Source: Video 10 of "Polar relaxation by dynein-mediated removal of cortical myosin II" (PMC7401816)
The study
The authors film one-cell C. elegans embryos, held on coverglass without being flattened, and ask how astral microtubules influence the cortical actomyosin network during anaphase and cytokinesis.

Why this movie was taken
It is a close-up of part of the cell edge in one untreated anaphase embryo, at the midplane, by spinning disk confocal microscopy. Magenta is NMY-2::tagRFP-T (non-muscle myosin II); green is tubulin::YFP (microtubules and unpolymerized tubulin). The authors added the arrowheads: red marks a myosin II particle, blue marks two flanking peaks of cortical myosin II. Single panel; scale bar 5 µm. The printed clock runs from -3.4 to 20.5 s; what time zero marks is not stated. The sequence is repeated three times. The caption gives the anterior cortex and 1.80 s per frame, but the clock fits about 1.7 s, the interval given for the companion posterior movie, so which side is shown is not fully certain.

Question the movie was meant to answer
How do individual cortical myosin II particles and the surrounding cortex behave in relation to astral microtubules during anaphase?

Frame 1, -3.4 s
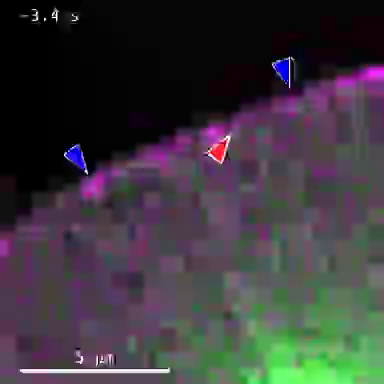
The cortex of this one-cell embryo is a thin actomyosin layer under the plasma membrane, where non-muscle myosin II (NMY-2) pulls on actin filaments and generates tension. In anaphase, RhoA signalling is known to build up myosin at the equator for the furrow, while astral microtubules limit contractility nearer the poles; how they do so is less settled. Those microtubules grow from the centrosomes to the cortex, where anchored dynein pulls on them to position the spindle. The movie can therefore ask whether a myosin particle stays in the cortex, flows along it, or leaves it toward the aster, and whether the surrounding cortex moves too.

At this moment myosin forms a thin, uneven cortical layer. The marked particle is still part of it, lying between two flanking peaks roughly 2.5 and 5 µm away, the nearer one faint. Myosin is densest farther along the cortex, beyond that nearer peak, possibly toward the equator. Tubulin is concentrated some 8 to 9 µm inside the cell, probably around a spindle pole, and fades toward the surface. Single astral microtubules are not resolved, so contact between one and the particle cannot be judged. The cortical outline is smooth, with no visible indentation at the particle.

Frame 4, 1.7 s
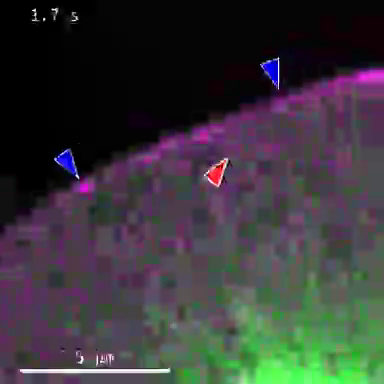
The marked myosin particle is leaving the cortex toward the aster. It is still at the surface at -1.7 s, begins to move in by 0.0 s, and by 1.7 s has gone roughly 0.9 µm inward, just over 0.3 µm/s in its fastest step. That is directed enough to suggest pulling, probably by dynein-based transport along an astral microtubule, though neither dynein nor a single microtubule under the particle can be seen. The particle itself is now only a faint, diffuse myosin signal, so this reading leans on the arrowhead.

The surrounding cortex does not follow it inward. A myosin patch remains at the surface just above, and the outline shows no indentation, so a small piece seems to detach rather than the whole layer buckling. The flanking peaks shift together by 0.3 to 0.4 µm, away from the densest myosin, with their spacing nearly unchanged. This could be slight cortical flow or movement of the whole embryo, but not local contraction around the particle.

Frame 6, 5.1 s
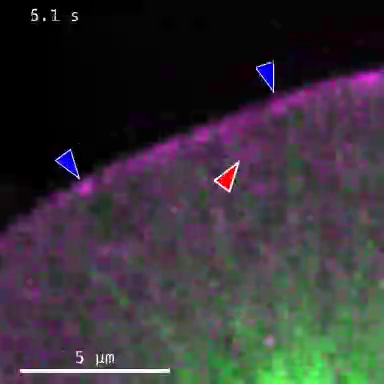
The marked myosin particle stays inside the cytoplasm, but its inward movement is no longer a steady run. It gains almost no depth from 1.7 to 3.4 s, shifting instead about 0.3 to 0.4 µm parallel to the surface, toward the denser myosin. Its mark then moves inward about 0.3 µm by 5.1 s, under 0.2 µm/s and slower than its departure. A pause and slower advance would fit resistance from cortical actin or intermittent motor engagement, both guesses. Faint myosin signal between mark and cortex could be a trailing link, but the particle is too dim to be sure, and no individual microtubule is resolved beside it.

The cortex above remains smooth and unindented. The bright myosin patch beside the departure site dims, leaving weaker cortical myosin. The far peak hardly moves, while the near peak's mark shifts about 0.2 µm toward it, so the earlier shared shift has not continued as a flow. Deeper, an unmarked myosin spot moves about 0.3 µm toward the tubulin-rich region between 3.4 and 5.1 s; its origin is unknown.

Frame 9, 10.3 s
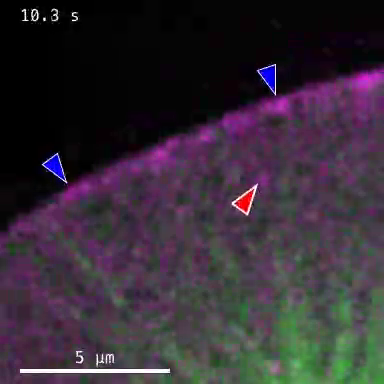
The marked myosin particle keeps moving inward, gaining about 0.9 µm of depth in 5.2 s (just under 0.2 µm/s) and ending roughly 2 µm inside its starting place. Its mark swings about 0.5 µm along the surface and partly back, so it is not on one straight run; track switching or a swaying microtubule are guesses. At 10.3 s it is a faint spot with no clear myosin strand to the cortex, weakening the trailing-link idea.

Some astral microtubules or bundles now appear as lines reaching toward the cortex near the far peak, but none is clearly traceable to the particle. The tubulin-rich region dims and becomes streaky, probably as the pole shifts deeper or out of focus. The deeper myosin spot moves inward at a similar speed, so movement with the aster or cytoplasm could contribute alongside dynein transport.

The cortex stays unindented. The flanking peaks close slightly, from 7.1 to 6.9 µm by 6.8 s, then separate to about 7.6 µm. Most of that is an outward step of about 0.4 µm by the far peak's mark at 10.3 s. It passes from the original myosin spot, now dimmer but still in place, to a second spot about 0.5 µm farther out, so much of this step is redistribution rather than cortical movement.

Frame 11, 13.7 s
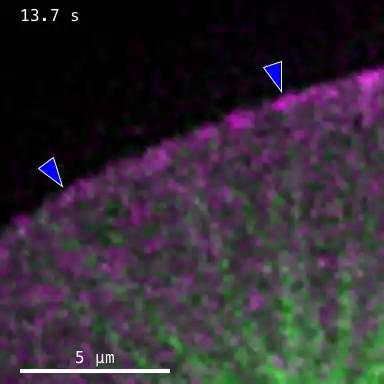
The myosin particle's trackable journey ends here. It advances only about 0.15 µm deeper by 12.0 s (near 0.1 µm/s) while drifting about 0.3 µm parallel to the surface, toward the denser myosin. By 13.7 s it is no longer marked, and I cannot pick it out. It may have disassembled, dispersed or left the focal plane; arrival at the pole is not shown, since tubulin is densest several µm deeper. The inner myosin spot gains almost no depth by 12.0 s and is also lost by 13.7 s, so the shared inward movement has stopped and a focus change could remove both.

The flanking peaks now spread. Both marked peaks move outward by about 0.2 µm, widening their spacing from roughly 7.6 to 8.0 µm, mostly by 12.0 s. Losing a contractile particle could locally weaken the network and let neighbouring cortex pull away, but the shift is small, and myosin turnover could also move a peak. The departure site is not left empty: a myosin clump brightens almost exactly where the particle left. The cortex is therefore not cleared, and it stays unindented.

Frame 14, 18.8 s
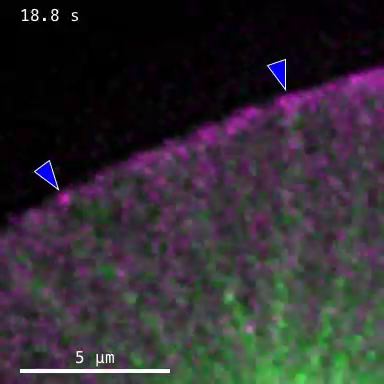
The cortex between the flanking peaks keeps widening, from about 8.0 to 8.3 µm, so the earlier separation persists. It comes unevenly: spacing changes by only about 0.1 µm until 17.1 s, then the far peak's mark moves about 0.25 µm outward by 18.8 s. The near peak shifts only about 0.1 µm, toward the denser myosin. This fits a tensed network relaxing where a contractile element was lost. However, the far peak is weak until 17.1 s, and at 15.4 s an equally bright spot stands about 0.6 µm behind it. It then brightens to a compact spot at 18.8 s, so myosin turnover could account for part of its step.

Between 15.4 and 17.1 s, an astral microtubule or bundle reaches toward the cortex beneath the near peak, and a fainter streak remains at 18.8 s. That peak stays at the surface, so microtubule proximity alone does not visibly remove myosin here. Myosin persists between the peaks, including a clump at the departure site, and the marked particle does not visibly reappear.

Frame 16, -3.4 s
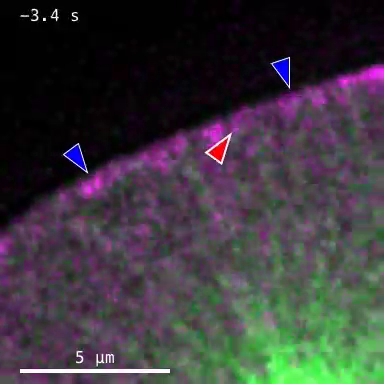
The cortex makes its largest outward step of the late phase in the final 1.7 s, when the flanking peaks separate from about 8.3 to 8.7 µm. The clock then returns to -3.4 s, so the reappearing particle and denser tubulin are the replay's starting state, not recovery.

Across the full 24 s the peaks separate by about 1.4 µm (from 7.3 to 8.7 µm). Nearly all of this comes from the far peak, while the near peak ends about where it began, so the widening is one-sided. The near peak's side may be held by the denser myosin beyond it, a guess.

The order, particle inward first and sustained widening later, fits pulling along astral microtubules removing a contractile element and letting tensed cortex relax. But the far peak starts as a bright patch and ends as a dimmer spot, so myosin turnover could exaggerate its movement. One particle cannot establish cause. The outline never indents, and myosin remains between the peaks.

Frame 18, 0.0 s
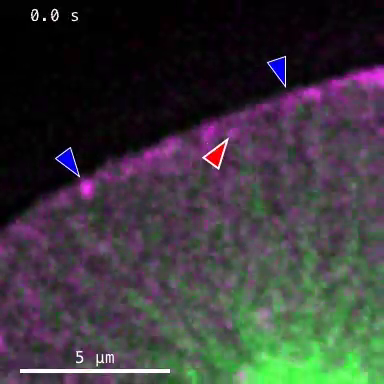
The marked myosin particle begins to leave the cortex here, in the replay of the same departure. At -1.7 s it is a distinct spot at the surface. By 0.0 s it is dimmer and roughly 0.3 µm deeper, just under 0.2 µm/s, as if cortical attachments start to yield under a pull (a guess). A radially oriented tubulin streak lies about 1 to 2.5 µm inward of it, on a line that would pass within about half a micrometre. It does not reach the particle, so an astral microtubule track remains unproven. The cortex stays unindented.

At the far peak, two neighbouring myosin spots become one compact spot, through merging or loss of one. The brightest spot hardly moves, although its mark shifts about 0.3 µm outward, so myosin remodelling can exaggerate peak displacement. The peaks' spacing is constant until -1.7 s, then grows by less than 0.2 µm, too little to show relaxation yet.

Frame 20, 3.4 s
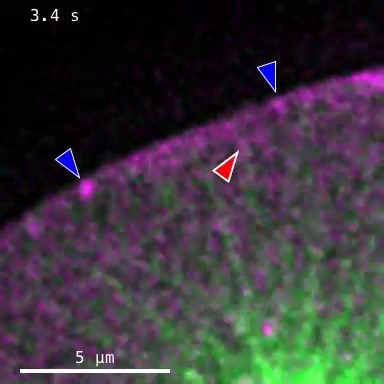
The marked myosin particle leaves the cortex in one quick step and then stalls. Its mark goes about 0.55 µm deeper by 1.7 s (just over 0.3 µm/s), then gains no depth by 3.4 s while sliding roughly 0.4 µm parallel to the surface, toward the denser myosin. A pull meeting residual cortical attachments, or a swaying microtubule, could do this; both are guesses, since tubulin streaks below do not clearly reach the faint particle.

The cortex does not relax yet. The far peak holds still while the near peak's mark shifts about 0.35 µm toward it, narrowing their spacing from 7.5 to 7.2 µm, so local contraction is possible. Changing myosin spots there could exaggerate this. The distinct patch beside the departure site dims sharply by 3.4 s, leaving weaker cortical myosin, unindented.

The deep myosin spot is faint at 0.0 s, cannot be followed at 1.7 s, and is bright at 3.4 s about 0.5 µm deeper. It has probably moved through the focal plane, so a cortical origin is unsupported.

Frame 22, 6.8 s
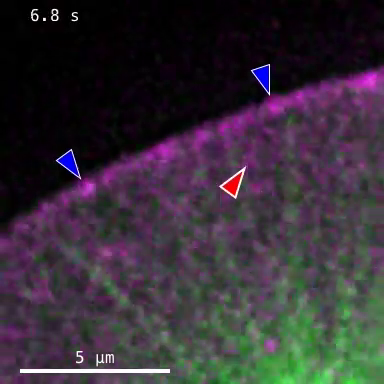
The marked myosin particle resumes its inward travel, but much of this motion may be shared with the aster. Its mark deepens by about 0.6 µm over 3.4 s (0.35 µm, then 0.25 µm). The deep myosin spot, several µm farther in, advances by almost the same two steps as the tubulin-rich region dims and retreats. That match suggests the aster and cytoplasm are drawing inward together, perhaps with the spindle pole, so this phase alone needs no dynein transport along a microtubule. The initial departure could still be a separate pull. A short myosin streak accompanies the mark at 5.1 s but is indistinct by 6.8 s.

The cortex still does not relax. The near peak's mark shifts another 0.2 µm toward the far peak, narrowing their spacing to about 6.9 µm. Myosin clumps brighten again between them, which would fit local contraction or fresh assembly. The near peak's spot dims and re-forms, however, so turnover could account for the shift.

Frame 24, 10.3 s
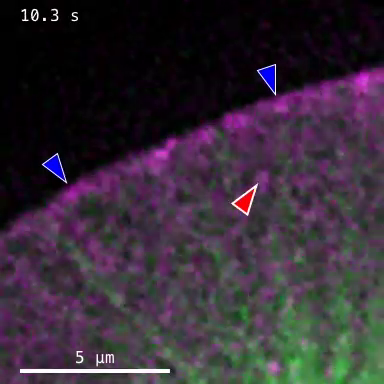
The marked myosin particle travels deeper, but not simply carried by the cytoplasm. Its mark gains about 0.4 µm of depth by 8.5 s and 0.3 µm more by 10.3 s (about 0.2 µm/s), ending on a faint, discrete spot. The deep myosin spot covers a similar 0.7 µm inward, so shared aster movement remains possible. However, it lacks the particle's sideways swing, about 0.5 µm toward the denser myosin and 0.4 µm back. A swaying microtubule or neighbour switching could cause that, but no track is resolved at the particle.

The flanking peaks now separate from 6.9 to about 7.6 µm, partly through the far peak's 0.4 µm outward step after 8.5 s. Its compact spot becomes two, the original one dimmer and a new one about 0.5 µm farther out, so the mark changes spots rather than following one. A myosin clump between that peak and the departure site barely moves, and cortical myosin gathers again beside the departure site. Local remodelling fits this better than uniform recoil from the lost particle. A persistent astral microtubule or bundle lies beneath the far peak, without visible myosin detachment or cortical indentation there.

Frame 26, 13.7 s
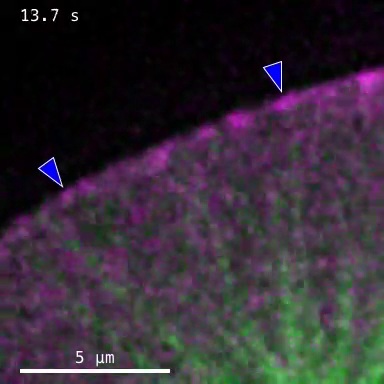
The marked myosin particle slows before it is lost, and the loss may not mean disassembly. By 12.0 s its mark gains only about 0.15 µm of depth while drifting 0.3 µm toward the denser myosin, over barely visible signal; by 13.7 s it is unmarked and indistinguishable from the cytoplasm. The deep myosin spot gains almost no depth by 12.0 s and is also gone by 13.7 s. Losing both in one interval hints at movement out of focus, though separate fates remain possible. At 12.0 s a radial tubulin streak, probably an astral microtubule, can be followed to within about 1 µm of the particle's last mark, but lines come as close to many other points at this depth.

The flanking peaks separate from about 7.6 to 8.0 µm, mostly by 12.0 s, yet the myosin clumps between them stay nearly in place. One clump brightens almost exactly where the particle left the cortex, so myosin refills the site instead of leaving a gap. The near peak's spot also moves less than its mark at first. Local myosin turnover therefore explains this small widening at least as well as cortex recoiling from the lost particle. The outline remains unindented.

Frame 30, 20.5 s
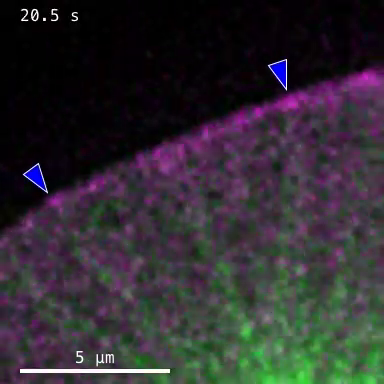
The cortex now spreads mainly beside the far peak, several µm from where the marked myosin particle left. The flanking peaks hold near 8.0 to 8.1 µm apart until 17.1 s, then separate to about 8.3 and finally 8.7 µm. The far peak's compact myosin spot itself moves about 0.35 µm outward in the last 1.7 s, matching its mark, so this final step looks like real cortical movement, while myosin just over 1 µm behind it stays put. The central myosin patch becomes indistinct at 18.8 s and lies almost in place at 20.5 s, and the clump at the departure site also stays where it was. Nearly all the widening therefore lies near the far peak. That fits local stretching or flow better than uniform recoil from the departure site.

An astral microtubule or bundle nearly reaches the cortex beneath the near peak by 17.1 s. Its clear part lengthens by about 1.3 µm in 1.7 s, near 0.8 µm/s, close to the growth rate reported for these embryos, about 0.73 µm/s (PMC5071606). A faint outer stretch was already there at 15.4 s, so swaying into focus may add to it. It fades by 20.5 s, with the near peak still cortical and the outline unindented.

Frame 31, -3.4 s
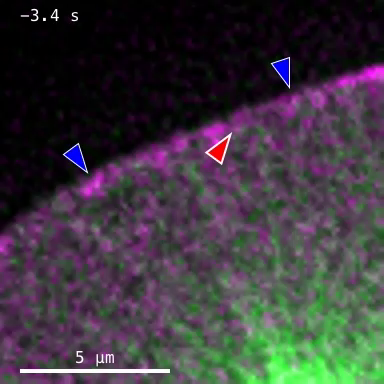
The cortex shows no new behaviour here. The clock has restarted, so the marked particle's return and the denser tubulin are the starting state of the third replay, not myosin reassembly or aster recovery.

Set against the end state, the start shows that the cortex did not stretch evenly. The flanking peaks' marks go from about 7.3 to 8.7 µm apart, almost all from the far one. The myosin patch midway between far peak and particle is within about 0.3 µm of the same place at both times. The end state also has a weaker myosin spot almost exactly where the bright far peak began. The far peak may therefore have dimmed there while myosin gathered farther out, even if its last step was real movement. Turnover and local flow probably both contribute to the total displacement, and recoil from the lost particle is not demonstrated.

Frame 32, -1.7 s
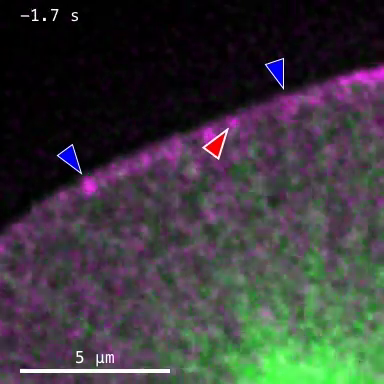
The marked myosin particle is still held in the cortex, and has become a distinct spot there just before it leaves. At -3.4 s its mark lies beside a broader myosin patch. By -1.7 s a compact spot stands at the mark, nearly 1 µm from the remaining patch. Myosin could have condensed or separated from its neighbour, or simply come into focus. The mark moves under 0.2 µm toward the surface, so inward pulling is not yet visible, and no astral microtubule is resolved at the spot.

Both flanking marks shift about 0.2 µm away from the denser myosin, keeping their 7.3 µm spacing. Some clumps between them seem to shift the same way, suggesting slight cortical flow. The far peak's elongated patch becomes one round spot without following its mark, however, so remodelling contributes. Part of the shared shift I described with the particle's departure therefore precedes it and cannot be its consequence.

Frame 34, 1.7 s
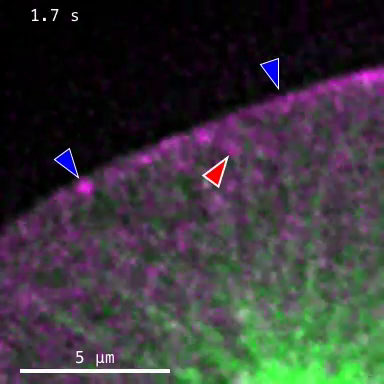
The marked myosin particle detaches almost perpendicular to the cortex, as expected if something pulls it toward the aster. Its mark deepens by about 0.3 µm by 0.0 s, then about 0.55 µm more by 1.7 s. Its slight sideways drift in the second step, roughly 0.25 µm away from the denser myosin, is matched by the neighbouring cortical patch and the near peak's mark. That part is therefore probably shared cortical flow, while only the particle moves inward. The far peak's spot barely moves in that step, so this reads as local flow more than whole-embryo drift.

The particle dims as it leaves, and diffuse myosin lies between it and the unindented surface at 1.7 s. This could be shed myosin, a trailing cortical strand or a membrane tube, which dynein is known to draw inward in these embryos. None is resolved. No astral microtubule visibly reaches the particle, so dynein pulling remains an inference. The flanking spacing only fluctuates between 7.3 and 7.5 µm, so the cortex does not recoil during detachment.

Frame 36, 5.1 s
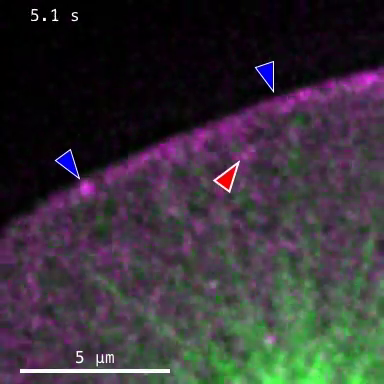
The marked myosin particle first slides along the inside of the cortex and only then travels inward, so its transport is interrupted. By 3.4 s its faint signal shifts about 0.35 µm toward the denser myosin without gaining depth. By 5.1 s it is about 0.3 µm deeper (just under 0.2 µm/s), and the spot is more distinct.

The deep myosin spot makes nearly the same inward step from 3.4 to 5.1 s while the cortex stays still, and the tubulin-rich region dims. This second phase therefore probably follows the aster and cytoplasm moving away from this cortex, perhaps as the spindle pole rocks, a known anaphase behaviour here. The sideways slide has no such partner and no resolved microtubule track.

The flanking marks narrow only from about 7.3 to 7.1 µm. The near peak's spot shifts toward the particle, but by 5.1 s a clump sits back where it began, so my earlier suggestion of local contraction now looks weaker than myosin turnover.

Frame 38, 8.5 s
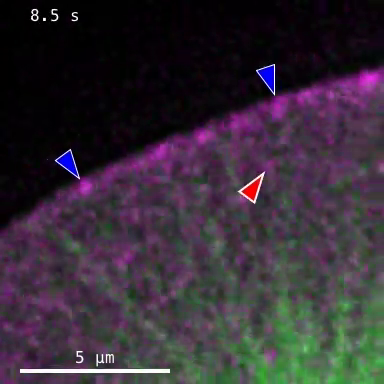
The marked myosin particle travels faster in this interval, mostly along the cortex. Its mark deepens by about 0.3 µm by 6.8 s. By 8.5 s it goes another 0.4 µm deeper and 0.5 µm toward the denser myosin, nearly 0.4 µm/s overall, as fast as its departure. The deep myosin spot gains almost as much depth, about 0.55 µm against 0.65 µm over the two steps, but shifts some 0.3 µm the opposite way along the surface. Inward movement may therefore be shared, while the sideways swing is not. The tubulin-rich region retreats and shifts toward the denser-myosin side, so a swinging aster could drag the particle. It is so faint among similar specks, however, that mistaken identity is possible.

A faint radial tubulin streak, probably an astral microtubule, lies beside the mark at 6.8 s but is left almost 1 µm behind by 8.5 s, making it a doubtful track.

The flanking spacing dips slightly and returns to 7.1 µm, showing no lasting contraction or recoil. Between the peaks, diffuse cortical myosin gathers into separate clumps, probably by local assembly or clustering, without indenting the surface.

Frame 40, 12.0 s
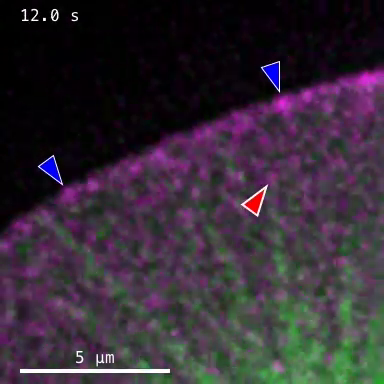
The myosin particle's inward transport runs down here, along with deeper myosin. Its mark gains about 0.3 µm of depth by 10.3 s but only 0.15 µm by 12.0 s. The deep myosin spot likewise moves about 0.4 µm, then almost stops, so aster or cytoplasmic movement probably supplies much of this phase. The particle's sideways swing is larger than any in that spot, so something local, perhaps a swaying microtubule, may add to it. At 12.0 s one radial tubulin streak comes within about 1 µm of the mark, too far and too ordinary for this depth to prove a track.

The flanking marks separate from 7.1 to about 7.9 µm, but the far peak is redistributing its myosin. Its compact spot gives way to two, one near the original place and one farther out under the mark. The central clumps stay in place and dim. This favours local turnover or spreading over recoil from the lost particle.

An astral microtubule or bundle extends to within about 0.5 µm of the surface near the far peak, slow enough for growth, yet myosin there remains cortical.

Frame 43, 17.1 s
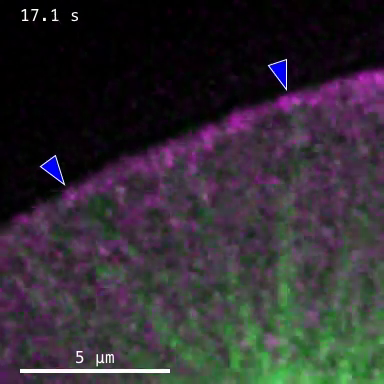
The cortex rebuilds myosin at the departure site as the aster appears to swing back. A clump already present there at 12.0 s becomes compact and bright by 13.7 s, within about 0.1 µm of where the particle left, and stays to 17.1 s. Assembly or clustering therefore probably refills the site instead of the cortex opening a gap. Meanwhile the brightest tubulin shifts away from the denser-myosin side and strengthens deep in the cell by 17.1 s, which fits spindle-pole rocking, though focus could contribute.

The marked particle's fate stays open. A faint myosin speck near its last position at 15.4 and 17.1 s could be it stalled, but is no clearer than many similar specks.

The flanking marks separate only from about 7.9 to 8.1 µm. The gap between the new clump and the near peak just fluctuates around 1.6 µm, so there is no clear local spreading beside the departure site.

Beneath the near peak, the clear part of an astral microtubule or bundle advances about 1.3 µm from 15.4 to 17.1 s, compatible with growth. The peak remains cortical and unindented.

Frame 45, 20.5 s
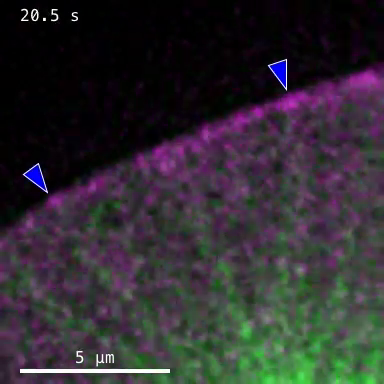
The cortex stretches beyond the central patch, on the far-peak side, more than at the particle's departure site. The flanking marks separate from about 8.0 to 8.3 µm, then 8.7 µm. In the last step the far peak's myosin spot moves about 0.35 µm outward, while spots 1.1 to 1.4 µm behind it hardly move, and the central patch ends almost in place. That gradient suggests local extension or flow, although changing patch shapes make it tentative.

At the departure site, the compact clump becomes two beads by 18.8 s. One stays almost where the particle left, and a brighter one stands about 0.6 µm closer to the near peak. The bead nearest the peak leaves a gap of only about 1.1 µm, so the cortex there rearranges its myosin and does not open up.

The astral microtubule or bundle beneath the near peak fades by 20.5 s, through shrinkage or swaying out of focus. The peak stays cortical, the surface stays unindented, and recoil from particle loss remains unproven.

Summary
The cortex is a thin actomyosin layer whose myosin II generates tension, while astral microtubules grow toward it from the spindle pole. Known cortical dynein pulls on these microtubules, but this movie labels neither dynein nor actin.

The marked myosin particle is cortical from -3.4 to -1.7 s, then detaches inward by 1.7 s, fastest at about 0.3 µm/s. It slides beneath the cortex by 3.4 s and travels on, reaching roughly 2 µm deep by 10.3 s. It slows by 12.0 s and is unmarked from 13.7 s, its fate unknown. Meanwhile the tubulin-rich region dims and retreats, then partly returns by 17.1 s, probably through spindle-pole rocking or focus change.

The surrounding cortex stays unindented and keeps myosin between the peaks, and a new clump builds at the departure site by 13.7 s. Its flanking peaks lie 7.3 µm apart at first, narrow slightly to about 7 µm near 5 to 8 s, then separate to 8.1 µm by 17.1 s and 8.7 µm by 20.5 s, mostly through the far peak. Part of that is the far mark passing to a second myosin spot about 0.5 µm outward at 10.3 s, so turnover contributes; the last step looks like local flow.

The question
The movie answers this partly. One myosin particle leaves the cortex toward the aster (-1.7 to 1.7 s) and moves deeper by 10.3 s, while the surface stays in place. The flanking peaks later spread (8.5 to 20.5 s). This order fits astral microtubules removing contractile myosin and letting tensed cortex relax.

The links remain unproven. Tubulin streaks come within about 1 µm of the particle at 0.0 and 12.0 s, but none is resolved at it. The particle is faint after detachment, and later inward motion may be shared with the aster. Widening is delayed, one-sided and far from a departure site that refills, so recoil is not demonstrated. The three passes replay one event, without a microtubule- or dynein-depleted comparison. The companion posterior movie shows a clearer case: a particle moving at up to about 0.8 µm/s to the edge of the aster.

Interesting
1. The particle's inward travel is interrupted: it slides along the cortex by 3.4 s, and later swings sideways. This could reflect residual actin attachment, a swaying microtubule or track switching. I am fairly sure of the marked path, but unsure of the cause, and at 6.8 and 12.0 s the mark lies over signal no brighter than background. Faster imaging with actin and dynein labels, plus dynein depletion, could test it.

2. Astral microtubules or bundles approach the cortex near the far peak (12.0 s) and near peak (17.1 s) without visible myosin detachment. Proximity may be insufficient without dynein engagement or weak cortical anchoring. Confidence is moderate, since one focal plane cannot show contact. Imaging growing tips and myosin near the coverslip, across many contacts, could test this.

3. Cortical myosin refills the place it lost. The departure site dims by 1.7 to 3.4 s, and a clump within about 0.1 µm of it is bright at 13.7 s. Fresh assembly, clustering of neighbouring myosin or a focus change could explain this. I am fairly sure of the change, not its mechanism. Single-molecule myosin tracking and a RhoA activity reporter could separate turnover from flow.

